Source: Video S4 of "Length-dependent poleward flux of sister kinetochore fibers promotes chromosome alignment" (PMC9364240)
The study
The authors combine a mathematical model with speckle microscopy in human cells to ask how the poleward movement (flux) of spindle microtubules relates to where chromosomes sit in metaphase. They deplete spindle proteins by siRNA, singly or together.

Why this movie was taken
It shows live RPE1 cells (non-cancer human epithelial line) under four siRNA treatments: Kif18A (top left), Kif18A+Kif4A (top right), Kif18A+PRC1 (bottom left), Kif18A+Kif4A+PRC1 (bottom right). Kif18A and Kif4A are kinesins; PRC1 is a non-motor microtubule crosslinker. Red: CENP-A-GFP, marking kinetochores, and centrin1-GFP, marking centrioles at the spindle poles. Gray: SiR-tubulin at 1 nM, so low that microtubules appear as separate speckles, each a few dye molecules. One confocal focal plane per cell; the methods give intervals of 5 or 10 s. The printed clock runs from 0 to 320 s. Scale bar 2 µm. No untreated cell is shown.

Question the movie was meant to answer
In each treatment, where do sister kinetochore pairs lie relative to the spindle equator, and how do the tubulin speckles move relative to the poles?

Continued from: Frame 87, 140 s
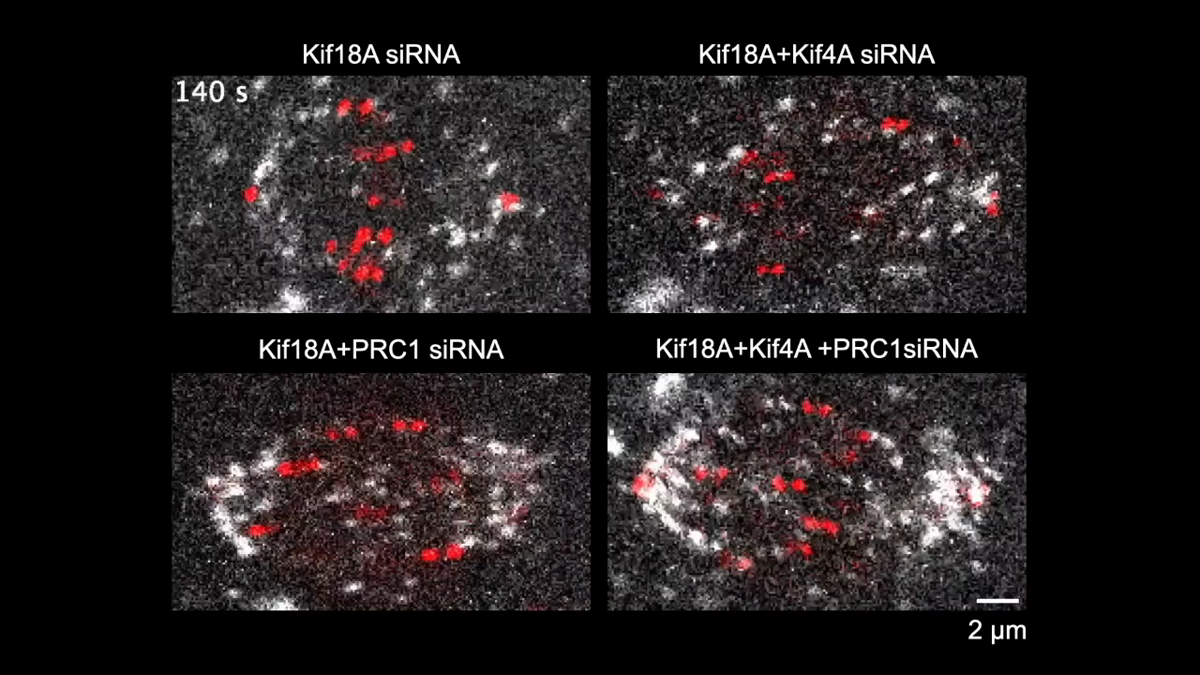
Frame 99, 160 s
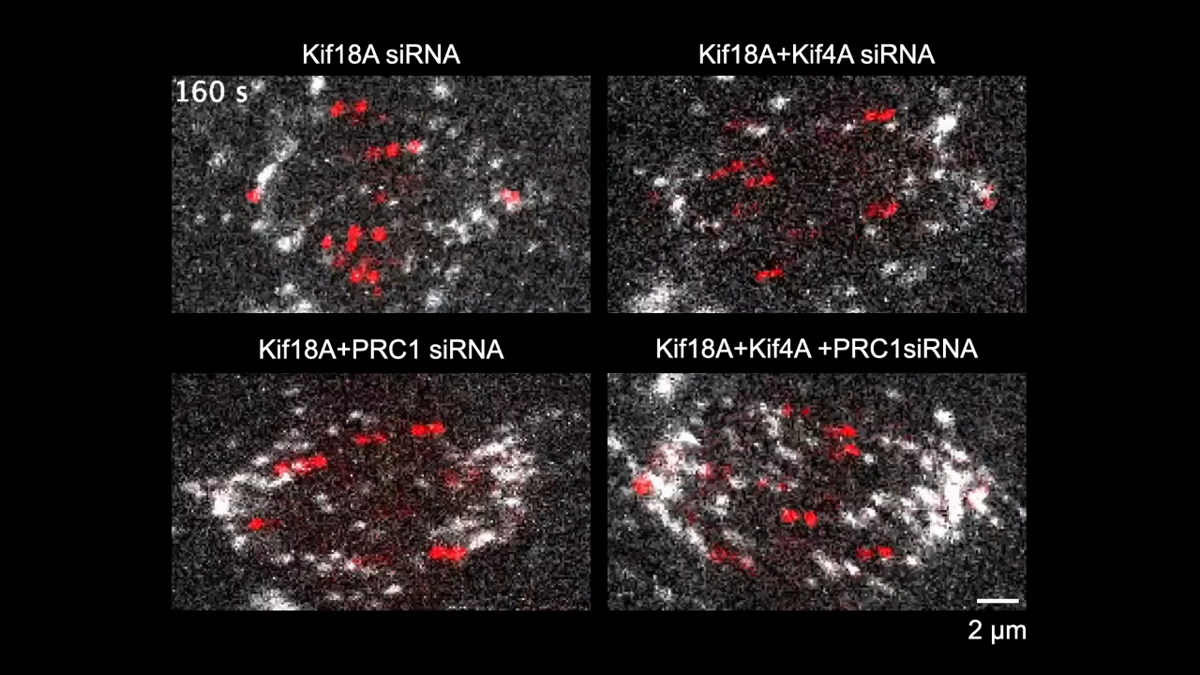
Sister pairs lacking Kif18A, Kif4A and PRC1 briefly move the same way: the uppermost, central and lower pairs each shift about 0.8-1 µm toward the left pole, faster in the first 10 s. The poles, the leftmost pair and an upper-right neighbour do not follow, so this is not drift. Their fibres probably shorten on one side and grow on the other in phase, by chance or through lateral coupling. The uppermost and lower pairs cross the midline and the central pair slips farther off it, so the equator again does not stop them. A lower-right pair, now in focus, sits about 3 µm off-centre.

After Kif18A+PRC1 depletion, an upper pair runs 1.4 µm steadily to the equator while the uppermost pair moves another 0.9 µm away.

After Kif18A+Kif4A depletion, one pair moves inward by 0.7 µm and another 0.9 µm outward. The Kif18A-only band persists, with shifts under 0.5 µm. Speckle files near the poles outline fibres, but flux remains unmeasured.

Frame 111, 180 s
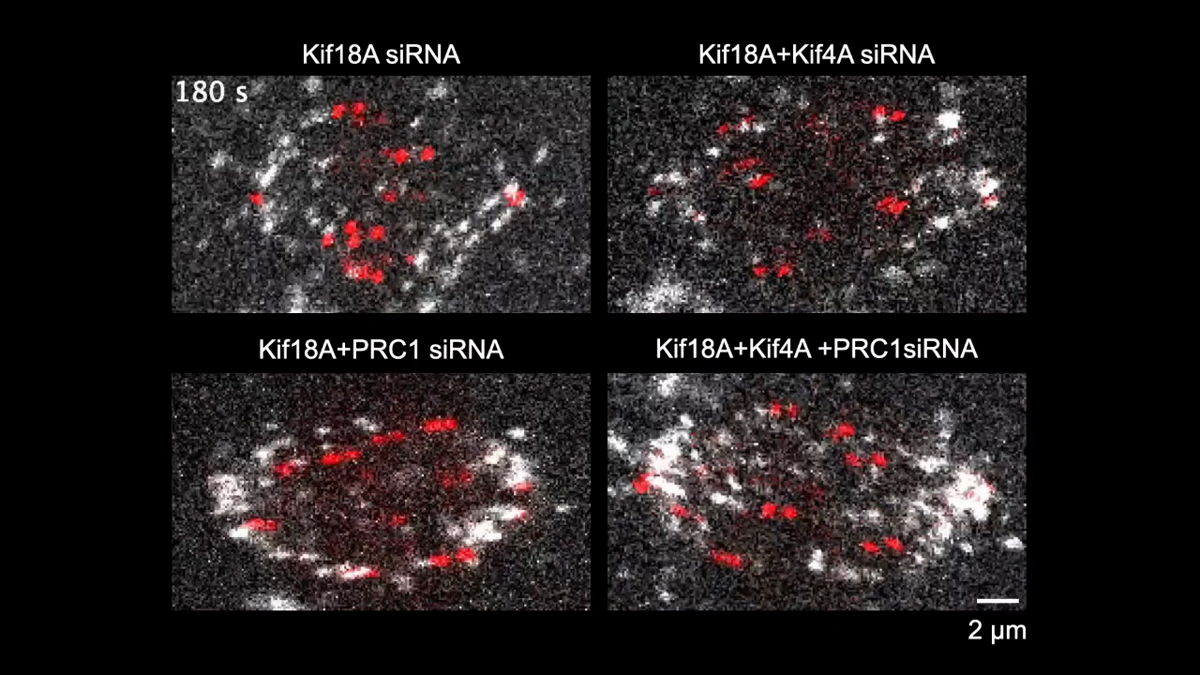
Without Kif18A and PRC1, the fibres keep driving sister pairs through the equator. The upper pair that had just reached the midline continues about 0.8 µm beyond it. Behind it, a left-hand pair leaves a near-stationary kinetochore and advances about 1.5 µm inward at a steady 4-5 µm/min. The uppermost pair creeps another 0.6 µm outward in the same direction, but the pair near the left pole does not follow, so whole-spindle drift cannot account for this. Neighbours may be laterally coupled, or in phase by chance. The lowest pair stretches from about 0.8 to 1.3 µm, probably from opposing pull, though tilt could contribute.

In the triple-depleted cell, the lower central pair leaves the midline, moving about 1 µm toward the left pole with constant spacing, while an upper-right pair moves about 0.7 µm the other way.

Kif18A+Kif4A pairs shift under 0.5 µm, but the lowest stretches to about 1.2 µm. The Kif18A-only band persists. Parallel speckle files at its right pole probably outline fibres; flux remains unmeasured.

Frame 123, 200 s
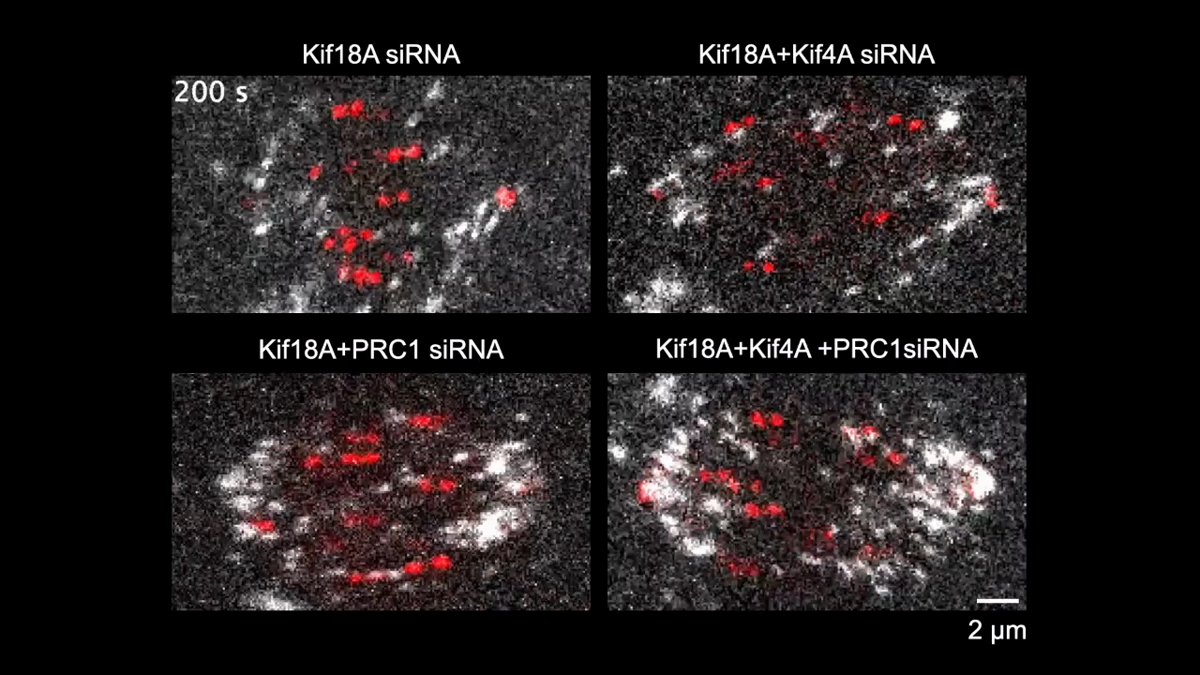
Sister pairs lacking Kif18A and PRC1 now mostly reverse toward the equator, so reversals can still re-gather chromosomes after an overshoot. The pair that had just arrived from the left goes about 1 µm further inward, and the kinetochore it left behind now follows by about 1.4 µm. From the other side, the lowest right pair returns about 1.2 µm at a steady pace, its sisters still roughly 1.2-1.4 µm apart, consistent with coordinated fibre growth and shrinkage under tension. An upper pair recrosses the midline, and the pair near the left pole stays put.

The triple-depleted cell does the opposite near its centre: the uppermost and central pairs move about 0.8 µm toward the left pole while two upper-right pairs move 0.5-0.8 µm the other way, leaving few in-focus pairs midway. A lower-left pair moves inward, so the dispersal is incomplete.

Kif18A+Kif4A pairs shift 0.6-0.8 µm in mixed directions. In the Kif18A-only cell the band persists, but a kinetochore about 3 µm off-centre comes into focus, so the band understates misalignment. Speckle flux remains unmeasured.

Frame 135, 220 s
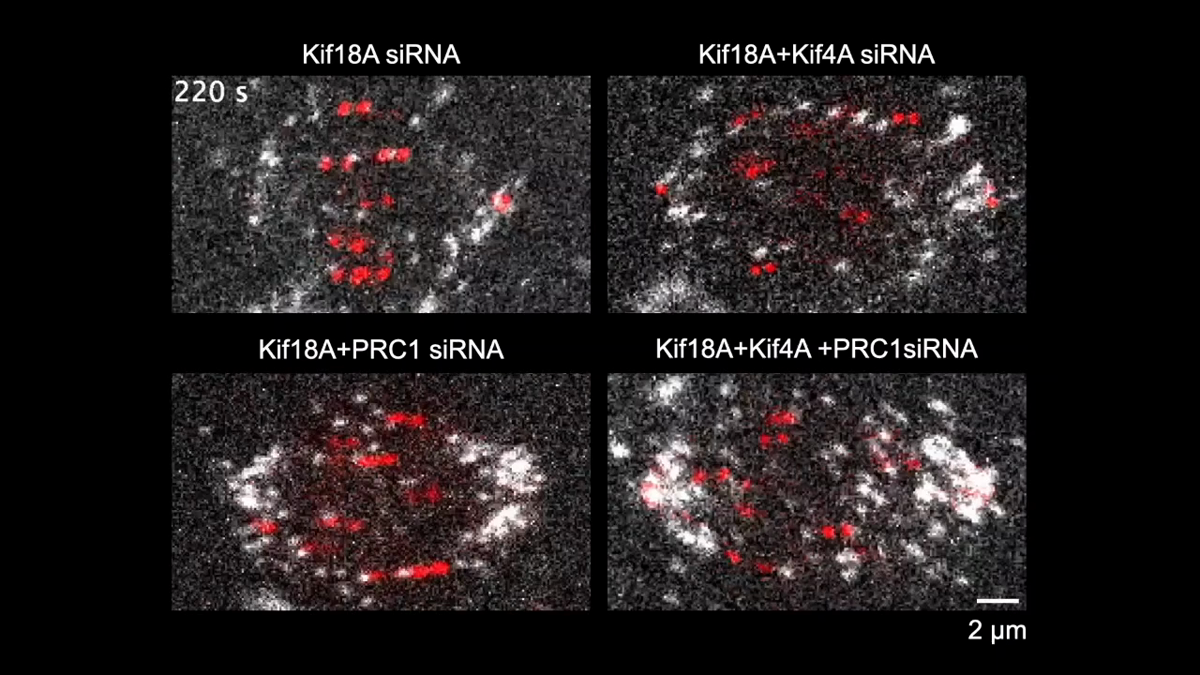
Sister pairs lacking Kif18A and PRC1 keep choosing directions independently: the uppermost returns about 0.9 µm and the right-hand pair about 0.6 µm toward the equator, while one upper and one lower pair on the left each move about 0.9 µm poleward. The pair near the left pole still hardly moves. The regathering I described at 200 s was therefore partial.

In the triple-depleted cell, one sister of the central pair creeps about 0.4 µm toward the left pole while its partner fades from focus, and an upper-right pair moves about 0.8 µm toward the right. The uppermost reverses, moving inward at about 2 µm/min, and a lower pair enters focus about 1 µm from the midline. This again fits active fibre growth and shrinkage with weak positional restraint.

After Kif18A+Kif4A depletion, a right-hand pair moves steadily inward by about 1 µm; the lowest narrows through relaxation or tilt.

The Kif18A-only band persists. Its off-centre kinetochore now appears with a probable sister, placing the pair about 2 µm from the equator. Flux remains unmeasured.

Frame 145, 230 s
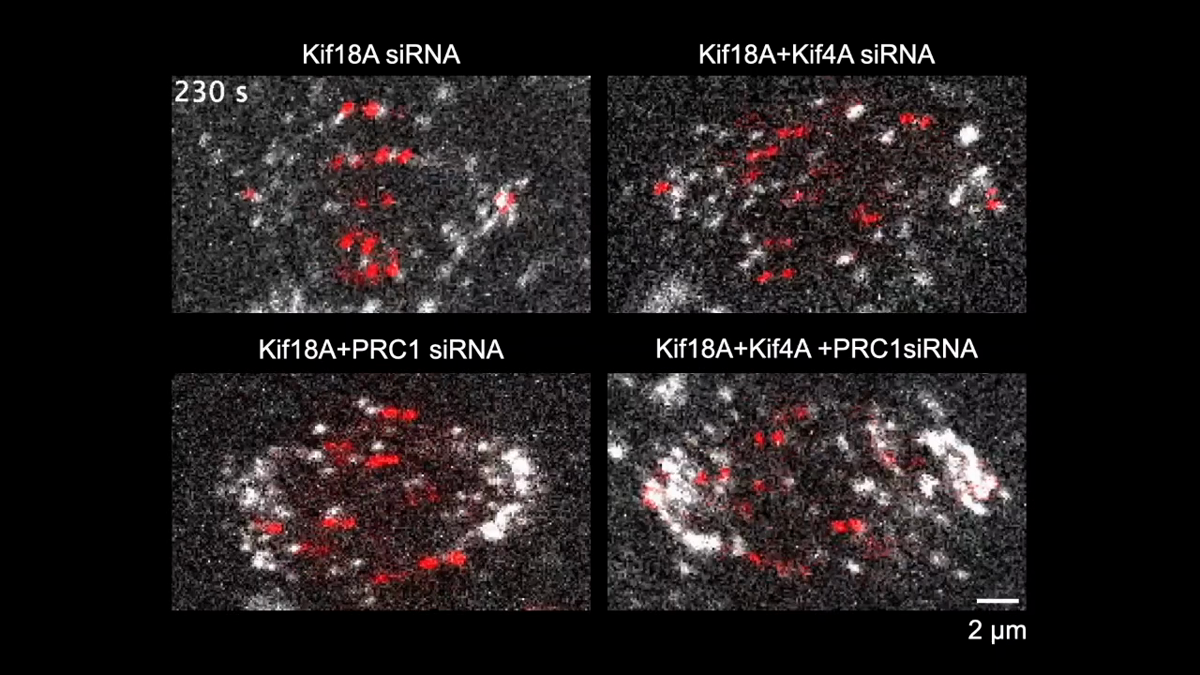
With both centrin-marked poles in focus, the Kif18A-only spindle can be measured directly: its poles sit about 12 µm apart and all in-plane kinetochores lie within roughly 2 µm of the midpoint. This cell still centres most visible chromosomes without Kif18A, despite the off-centre pair seen at 220 s.

After Kif18A+PRC1 depletion, the lowest right pair turns back outward by about 0.6 µm, its sisters spreading to about 1.4 µm, consistent with renewed pull on the centromere. Other pairs shift less than 0.5 µm, so the earlier inward return is not sustained.

In the triple-depleted cell, a lower-left kinetochore and the uppermost pair move inward by about 0.9 and 0.6 µm, while a lower-right pair moves 0.5 µm off-centre, again in no common direction.

After Kif18A+Kif4A depletion, the left half changes abruptly in the last step: several kinetochores appear together, probably through refocusing, so identities are uncertain. The right-hand pair reverses by about 0.5 µm. Flux remains unmeasured.

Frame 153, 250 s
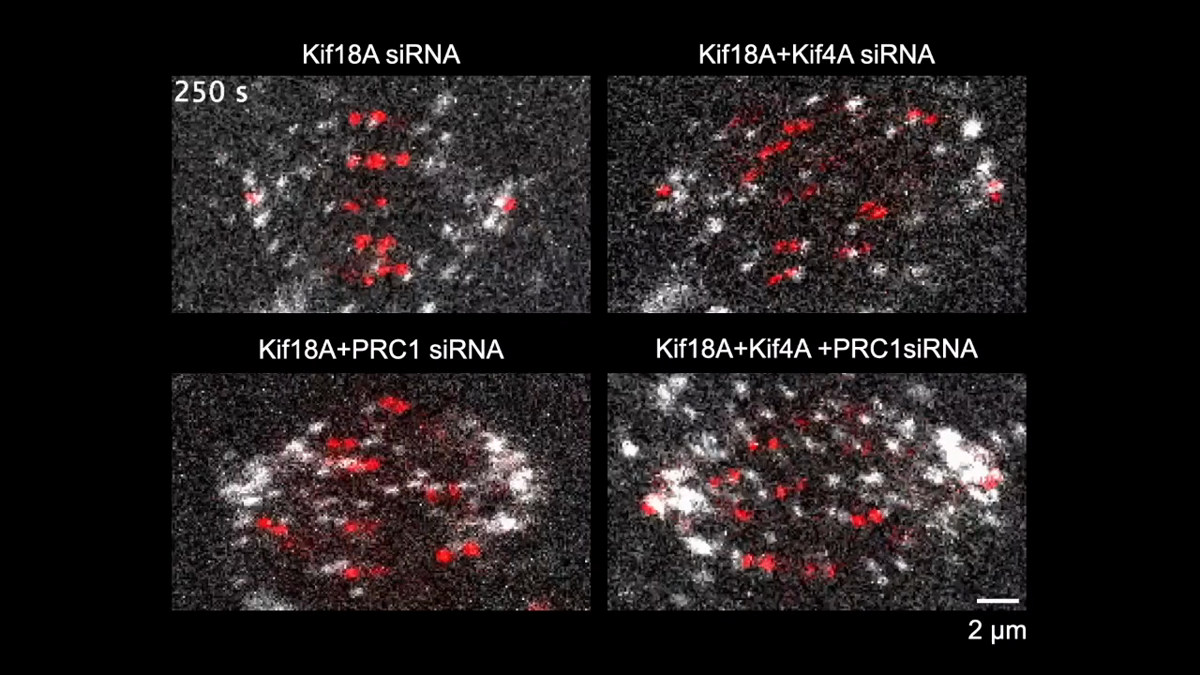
The fibres in the cell lacking Kif18A and PRC1 push neighbouring sister pairs in opposite directions again. A left-hand pair moves about 1 µm inward, mostly in the last 10 s, while an upper neighbour slips about 0.7 µm toward the left pole. On the right, the lowest pair extends its outward run by 0.7 µm with sisters still about 1.4 µm apart, consistent with a pair under tension; a second right-hand pair, now better focused, also moves outward. The pair near the left pole stays put.

In the triple-depleted cell, a left pair moves about 0.6 µm inward while the lower-right pair accelerates off-centre, reaching about 2 µm from the midline. The lower row now resolves into two pairs about 3 µm apart, partly through refocusing.

Most Kif18A+Kif4A pairs shift 0.3-0.6 µm the same way, with the poles nearly still; another pair enters focus. The Kif18A-only band tightens slightly, to about 1.5 µm either side of the midpoint. Speckles rearrange between frames, so flux remains unmeasured.

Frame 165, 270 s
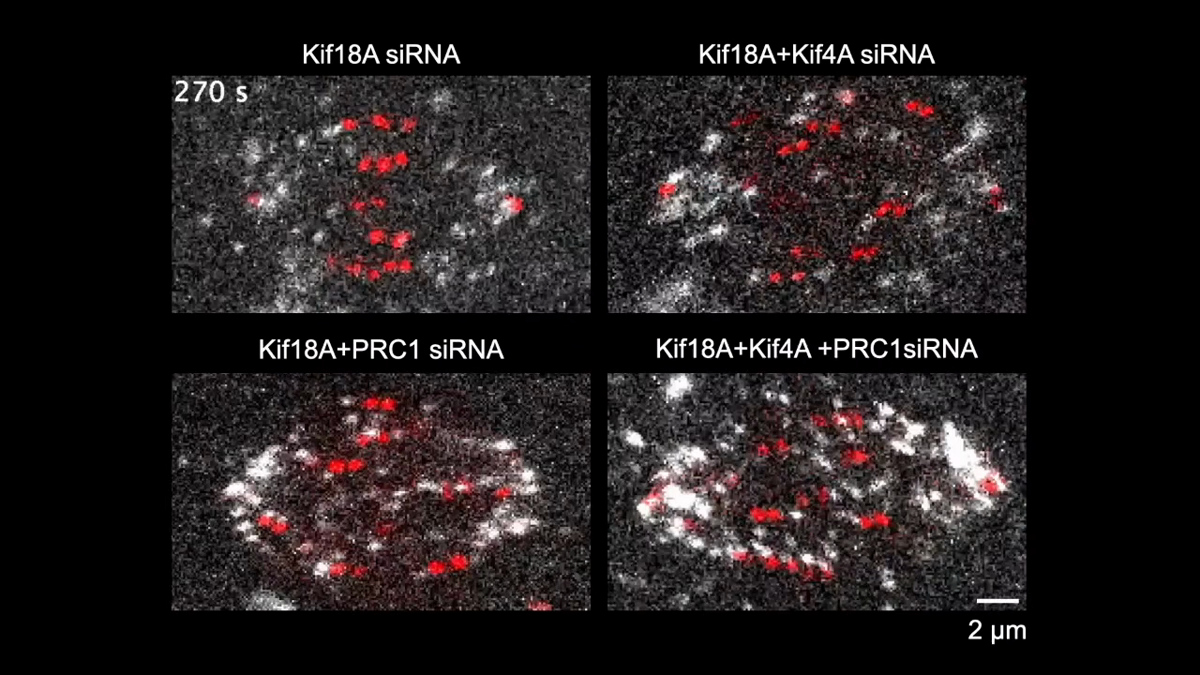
Most sister pairs lacking Kif18A and Kif4A now move toward the right pole together. Five shift about 0.5-1.3 µm while the poles stay nearly still, so their fibres probably shorten and grow in phase, perhaps through lateral coupling. This doesn't centre them: three left-half pairs move inward, but two right-half pairs move outward. The upper-right pair barely moves, and the lowest only stretches to about 1.1 µm.

After Kif18A+PRC1 depletion, two upper-left neighbours cross paths. One runs 1.6 µm steadily to the equator (near 5 µm/min) while the other slips 0.9 µm poleward. The lowest right pair returns about 0.5 µm with its sisters closer, through relaxation or tilt.

In the triple-depleted cell, the central pair moves 1 µm almost to the midline. A curved file of speckles from the left pole meets the lower kinetochores, probably an attached fibre.

The Kif18A-only band persists, despite one 0.7 µm shift and a dim kinetochore about 2.4 µm off-centre. Flux remains unmeasured.

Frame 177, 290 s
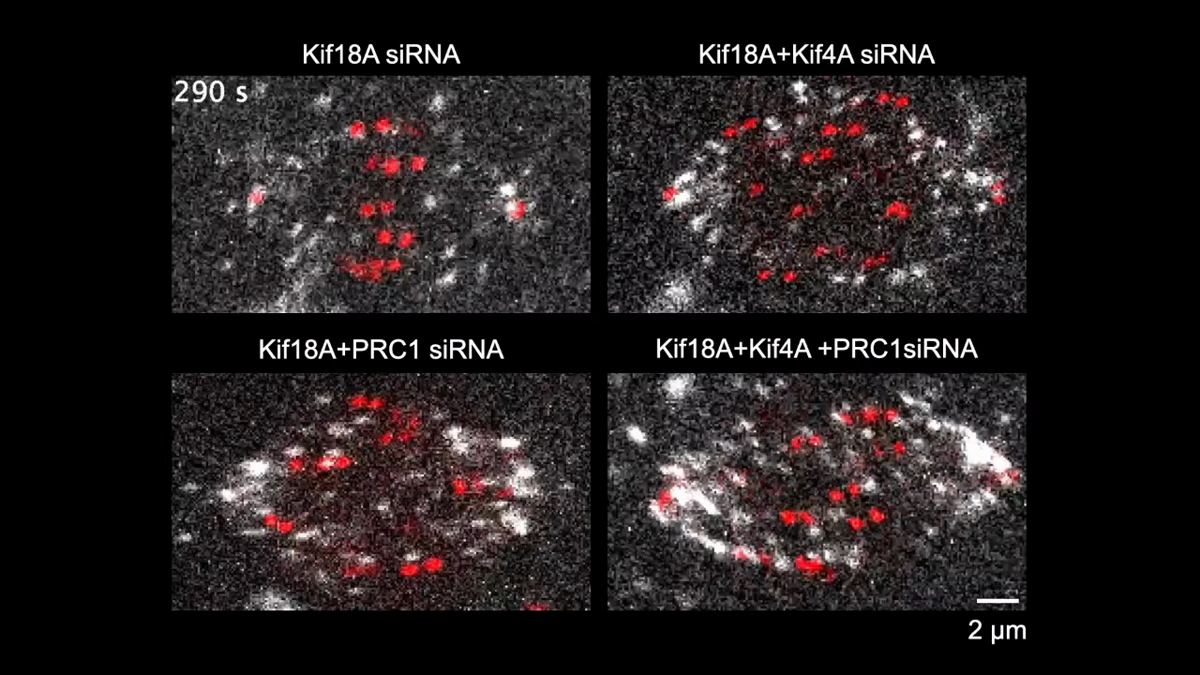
Sister pairs in the triple-depleted cell are partly regathered, although the whole spindle also shifts: both poles move about 0.6 µm rightward. Measured from the pole midpoint, two left pairs and the lower-right pair each come in by about 1 µm, and the central pair crosses the midline. The uppermost kinetochores move farther off-centre, so fibre growth and shrinkage still send pairs both ways.

After Kif18A+PRC1 depletion, the lowest right pair returns another 1.2 µm at a steady 4 µm/min, its sisters again about 1.1 µm apart, as expected if one fibre shortens while the other grows. The uppermost and a left-hand pair slip about 0.6 µm poleward.

After Kif18A+Kif4A depletion, the shared rightward motion breaks up: the upper-right pair moves 1.3 µm inward, against two upper pairs still moving right by about 1 µm, while two lower pairs move outward in opposite directions.

The Kif18A-only band persists, with shifts near 0.5 µm. Speckles cannot be matched, so flux remains unmeasured.

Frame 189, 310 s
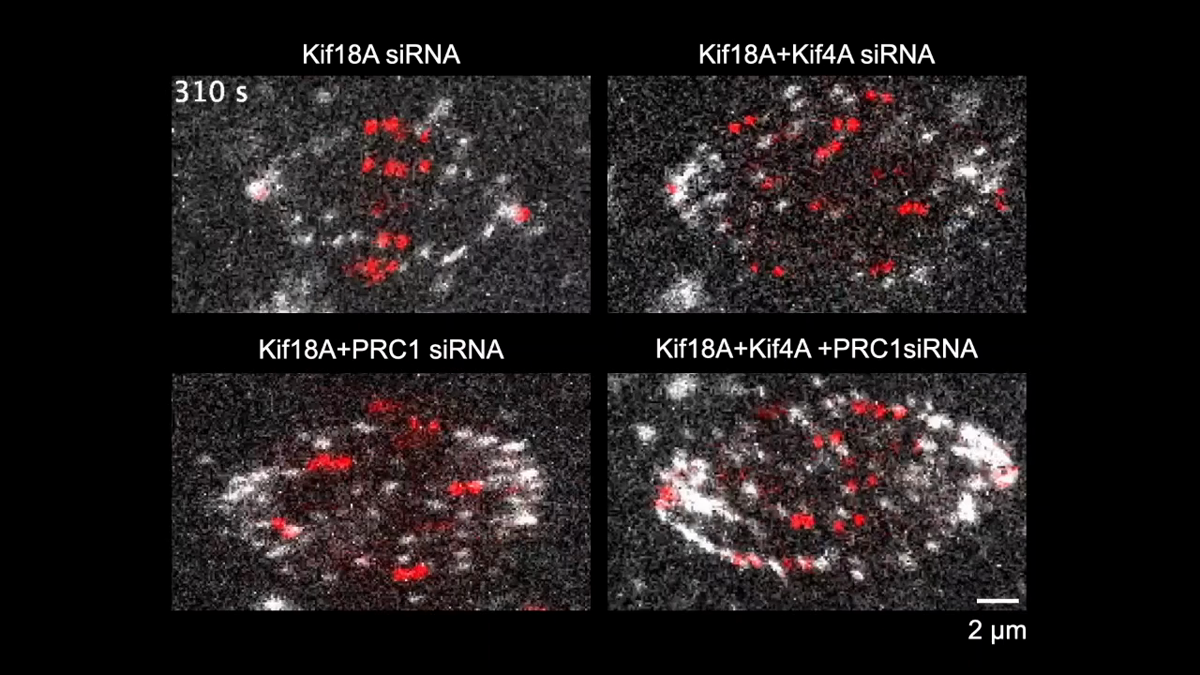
Sister pairs in the triple-depleted cell keep exchanging sides while the poles stay almost still. An upper-left pair moves about 1 µm rightward to near the midpoint and the lower-right pair returns about 0.9 µm, but the central pair slides 0.7 µm beyond the midline and the uppermost kinetochores drift about 0.5 µm farther off-centre. The partial regathering seen at 290 s is therefore not consolidating into a plate, as expected if fibre growth and shrinkage respond weakly to position.

After Kif18A+PRC1 depletion, the lowest right pair continues inward by only about 0.5 µm, so its run has slowed, and its sisters draw closer through relaxation or tilt.

After Kif18A+Kif4A depletion, two upper pairs move about 0.6 µm inward from opposite sides, whereas a right-hand and a lower-left pair each move about 0.5 µm outward.

The Kif18A-only band persists while one middle pair dims, probably leaving focus. Curved speckle files now run from its poles toward the band's edges, probably outlining fibres or outer spindle microtubules. Individual speckles still cannot be matched, so flux remains unmeasured.

